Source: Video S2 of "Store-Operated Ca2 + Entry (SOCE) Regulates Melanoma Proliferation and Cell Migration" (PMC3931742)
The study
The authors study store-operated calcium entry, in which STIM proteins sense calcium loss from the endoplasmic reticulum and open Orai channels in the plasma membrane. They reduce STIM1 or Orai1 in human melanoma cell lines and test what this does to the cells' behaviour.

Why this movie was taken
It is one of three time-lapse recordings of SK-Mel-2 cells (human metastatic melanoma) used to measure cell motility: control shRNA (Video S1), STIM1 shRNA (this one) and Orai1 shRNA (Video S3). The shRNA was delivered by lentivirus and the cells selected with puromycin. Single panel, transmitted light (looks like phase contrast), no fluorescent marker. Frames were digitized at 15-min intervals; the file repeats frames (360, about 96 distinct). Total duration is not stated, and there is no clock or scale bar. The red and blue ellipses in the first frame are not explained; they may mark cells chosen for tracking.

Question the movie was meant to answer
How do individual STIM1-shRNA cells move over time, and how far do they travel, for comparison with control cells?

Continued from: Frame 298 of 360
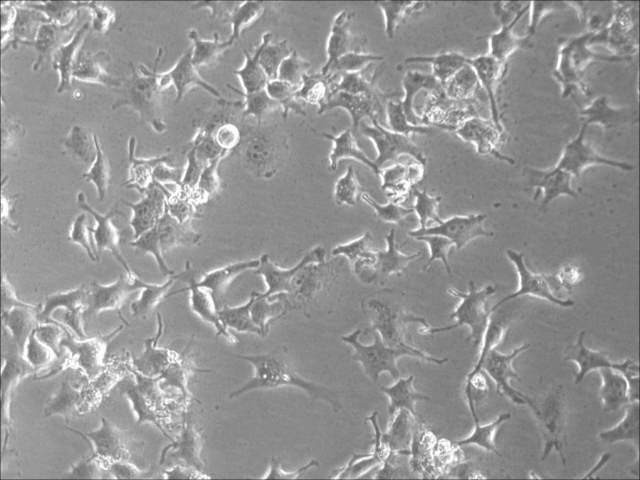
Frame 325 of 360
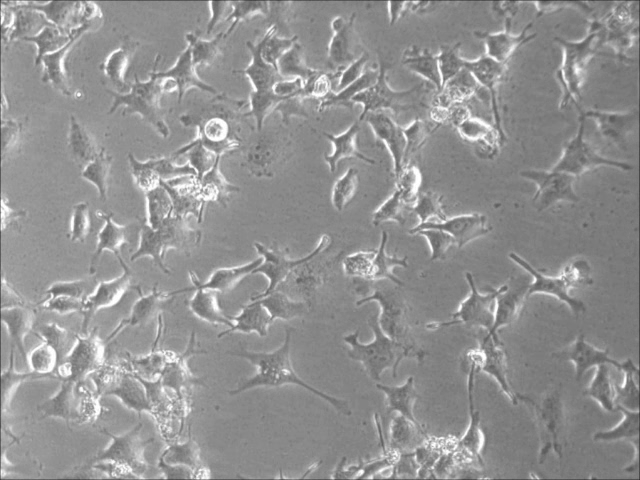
Re-adhesion proves short-lived for some of these STIM1-shRNA cells. The blebbed end of the upper-right group, which had flattened, draws back into a smooth, bright oval, so the recovery I described did not last. Near the centre, a spread cell contracts within one sampling step into a granular body beside its star-shaped neighbour and stays that way, probably through myosin contraction with adhesion loss. In the lower-left cluster, another cell becomes a smooth sphere, from mitotic entry or contraction. The blebbed former pair compacts and partly smooths, leaving death or recovery unresolved.

Protrusion often continues without travel: the isolated granule-rich cell grows a fourth arm while its body stays put. Two cells are exceptions. At the upper left, one separates from its partner and moves stepwise by over half a cell length, becoming oval as it goes. At the right, the attached cell that reached the blebbed body loses its long thin tail and pulls up against it, a completed rear release. So the knockdown does not abolish displacement.

The left-of-centre sphere remains undivided, and the blebbed body at the right gains a pale blister, supporting death.

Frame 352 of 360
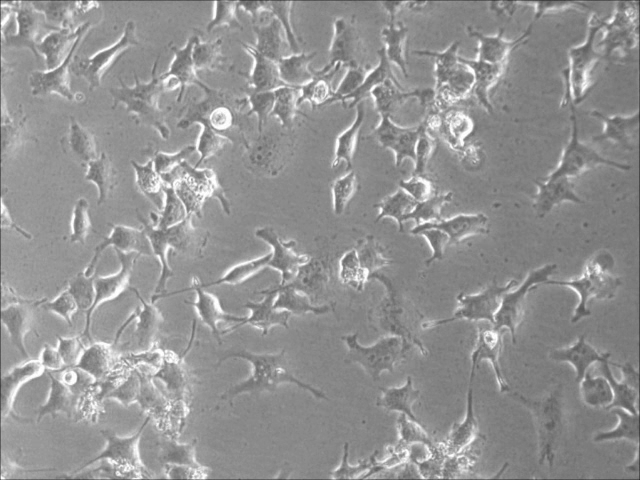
The STIM1-shRNA culture now shows a prompt division. In the lower-left cluster, the smooth sphere I left open between mitosis and contraction becomes two blebbing bodies within one sampling step, which lengthen in the next and flatten in the one after, without lasting blebs. This fits cytokinesis followed by integrin re-adhesion, so mitotic entry was the better reading. The left-of-centre sphere still has not divided.

Near the blebbed body at the right, the attached cell exchanges its long arm for a bridge to its neighbour, and that neighbour leans and shifts toward it by less than a cell length. The bridge then thins late to a thread, probably stretched as the first cell draws away; the blebbed body shifts the same way, as if towed. The isolated granule-rich cell shortens its long process late, with little body movement.

Outcomes diverge elsewhere: the bright oval in the upper-right group blebs again and gains a pale blister, favouring death, whereas the upper-left cell that moved re-spreads into a long spindle. It is healthy enough to polarize, but does not visibly continue its run.

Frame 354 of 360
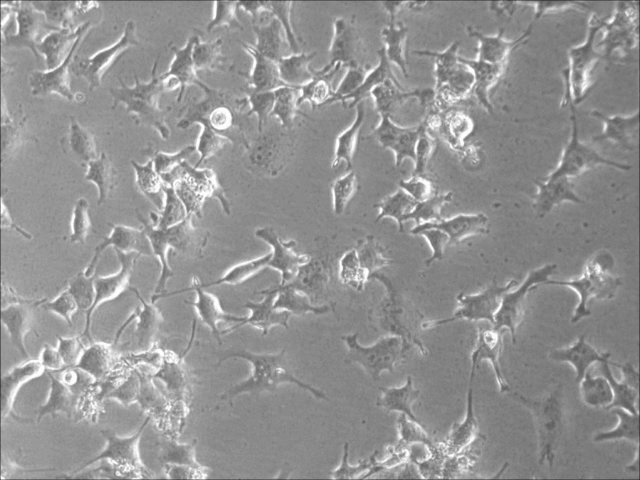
The STIM1-shRNA cells show no change over this interval: every process, tether and blebbed body keeps its position and outline, including the thin processes around the lower-left cluster, which have often shifted within a sample or two. The file holds each sample for several frames, so this is the same sample shown again and is not evidence that protrusion or contraction has paused.

The left-of-centre sphere is still undivided, and the isolated granule-rich cell keeps its arms. Nothing here changes the earlier reading that most of these cells reshape more than they travel, or shows whether that depends on STIM1, which needs the control tracks.

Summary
SK-Mel-2 cells crawl by linking actin protrusion, integrin adhesion, myosin contraction and rear release, a cycle that store-operated calcium entry can influence; in other cancer cells, calcium influx through STIM1/Orai1 helps adhesions disassemble (PMC7159923). Here, under STIM1 shRNA, these activities continued but seldom combined into sustained travel. The file holds 40 different images, nine frames each, so it spans about 9.75 h if each is one 15-min sample; times below assume this and lengthen if samples were dropped. In the first 1.5 h, cells exchanged arms and broke tethers almost in place, and a bottom-left cell divided near 1 h, its daughters spread by 1.75 h. From about 1.5 to 5 h, many rounded. A top-centre division was visible by 2.25 h, its daughters spread by 2.75 h; another cell took about 1.5 h from rounding to two bodies, near 3.75 h. Others blebbed, and an isolated cell collapsed around 5.25 h and never respread. From about 6.5 h, several rounded or blebbed cells re-adhered, sometimes briefly, so contraction was partly reversible. Meanwhile one cell at the right advanced by about a cell length, reaching the dead body near 8.25 h; an upper-left cell moved over half a length by 9 h, and a prompt division followed at about 9.25 h. Calcium and STIM1 were never visible.

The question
The movie answers this partly. Most STIM1-shRNA cells that could be followed remodelled strongly but travelled little. The isolated granule-rich cell moved less than a quarter of its length from frame 100 to the end, about 7 h. The blue-circled cell drifted slowly off the field edge by frame 190. The red-circled cell moved most of a cell length by frame 82, then little, and left by frame 253. Two unmarked cells, at the right (frames 208–325) and upper left (298–325), show that displacement remains possible. Video S1 has the same image spacing: over the first eight steps, six marked control cells away from the field edge moved a net 0.1–0.7 cell length, against 0.2 and 0.7 for the two marked cells here, taking about 50 pixels as a cell length. These few marks do not by themselves show reduced motility. Path length and speed in real units need a scale and full tracks; exit, crowding and death bias such estimates. Rounded and blebbed cells occur in the control too, so they cannot be credited to STIM1 loss.

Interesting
1. The left-of-centre sphere stayed round and apparently undivided from about frame 100 to the end, roughly 7 h, yet moved more than three of its own diameters, mostly after frame 244. It could be mitotically arrested or a detached, still-intact cell carried by neighbours; its travel without a spread edge favours carriage. Long rounding is fairly certain, and a control cell also stays round for hours; arrest is a guess. Histone-fluorescent chromatin, a viability dye and full control tracks would test it.

2. Some blebbed cells re-adhered while others did not (frames 244–325), and at least one dividing cell blebbed before its daughters spread. Reversible myosin contraction may therefore precede division, recovery or death. Recovery is fairly convincing for a few cells, but overlap hides individual fates. Caspase and membrane-integrity reporters, with sparse labelling and myosin inhibition, could separate these outcomes; STIM1 rescue would test dependence on the knockdown.

3. Living cells hold on to round or dead bodies. Small phase-bright bodies stay within or on the same attached cells, above the centre and at the upper left, throughout, and at the right a cell reaches a blebbed body and later shifts with it by about half a cell length. These could be engulfed corpses, living cell-in-cell structures or simple adhesion. Persistence and towing are fairly clear; engulfment and attraction are speculative. Confocal membrane labelling with lysosome and viability markers would distinguish them.

